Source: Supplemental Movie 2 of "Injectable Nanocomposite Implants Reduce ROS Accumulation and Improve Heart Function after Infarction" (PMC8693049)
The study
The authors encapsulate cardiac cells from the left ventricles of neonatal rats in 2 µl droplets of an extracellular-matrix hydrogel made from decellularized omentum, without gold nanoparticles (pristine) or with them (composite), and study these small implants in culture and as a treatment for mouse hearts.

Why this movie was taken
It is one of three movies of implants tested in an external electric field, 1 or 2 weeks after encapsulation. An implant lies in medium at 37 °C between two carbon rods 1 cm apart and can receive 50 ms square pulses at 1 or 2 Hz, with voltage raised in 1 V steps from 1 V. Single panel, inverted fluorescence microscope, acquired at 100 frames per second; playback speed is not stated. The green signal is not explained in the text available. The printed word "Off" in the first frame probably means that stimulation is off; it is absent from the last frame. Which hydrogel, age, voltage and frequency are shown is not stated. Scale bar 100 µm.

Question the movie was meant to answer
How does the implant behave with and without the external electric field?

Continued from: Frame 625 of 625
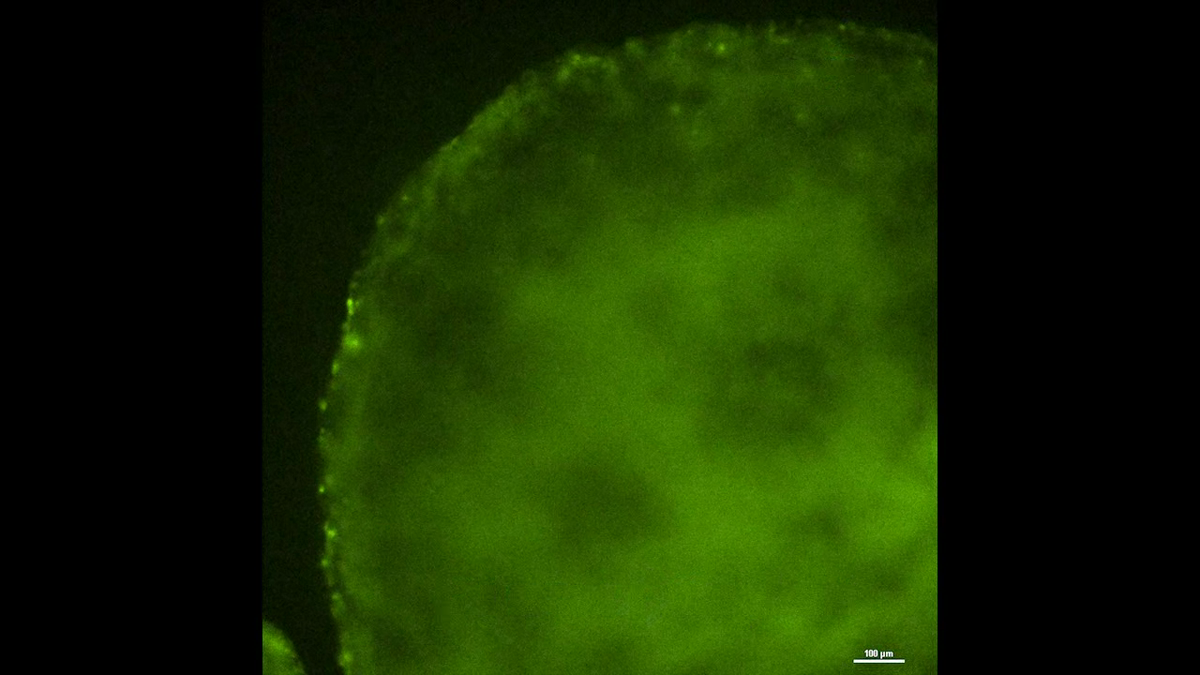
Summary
The implant is a piece of engineered heart tissue that rests without the field and beats with it. The label "50 ug/ml" probably means gold nanoparticles. The dye is not named, but its signal rises about 0.1 s before the rim moves and decays over several tenths of a second, which supports a calcium indicator. A pulse probably depolarizes the cells, L-type channels admit calcium, the sarcoplasmic reticulum releases more, and the cells shorten.

The implant rests for about 4.7 s, then gives five beats about 25 frames apart (onsets near frames 119 to 220), rests for almost 6 s, and gives ten beats about 12.6 frames apart (onsets near 368 to 482). If the labelled rates are right, the movie plays in real time at 25 frames per second and lasts 25 s. The labels trail the beats by about a third of a second. At 1 Hz the rim moves inward about 2 to 4 µm per beat. At 2 Hz later beats are smaller, and neither glow nor rim returns to rest between them.

The abrupt darkening after frame 581 also affects the cell-free medium and is not a cell response.

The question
Yes. Without the field, the implant has no whole-tissue rhythm; the only activity I found away from the pulse trains is a small local contraction near frame 560. With the field, most of the visible tissue brightens and contracts at the imposed rate, at both 1 and 2 Hz, and stops when the pulses should stop. The pulses themselves are not recorded, so one-to-one capture is inferred from the spacing and the counts of five and ten. The field can excite many cells directly, so synchrony does not prove gap-junction conduction.

The companion movies show that the pristine and 0.5 ug/ml implants also follow 1 and 2 Hz, and the 0.5 ug/ml implant shows two large spontaneous beats while Off. Capture is therefore not unique to gold. Three single implants with unknown voltage cannot rank the doses.

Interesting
1. At 2 Hz the tissue relaxes incompletely: the glow stays more than 1% above rest between beats and the rim about a micrometre inward, and both fall when pacing stops. Raised diastolic calcium is the likely cause, as in rat myocytes paced faster (PMC5556151). Confidence is high in the pattern, moderate in the cause. Test with a ratiometric calcium dye, and with SERCA inhibited.

2. Each beat starts earlier around the large dark patch, under the upper rim and at the lower left rim than in the middle of the left rim and the centre, by roughly 40 to 80 ms. Slow conduction between clusters or uneven direct excitation by the field are possible. Confidence is moderate, because frames were compared 80 ms apart. Test with the full 100 frames per second, reversed field polarity, point stimulation and a gap-junction blocker.

3. The rim creeps outward by about 4 to 7 µm over the movie, partly after each train, and a neighbouring piece's edge creeps toward it. Opposite movements rule out simple stage drift. Relaxing tension or gel swelling could explain it; I am sure of the movement, not the cause. Track beads in the gel with and without blebbistatin.

4. About 3 s after the last paced beat, part of the left rim twitches by a little over half a micrometre while a deep spot brightens and stays bright. Local calcium overload is a guess. Confidence is moderate, from one event. Test with longer recordings and local calcium imaging.

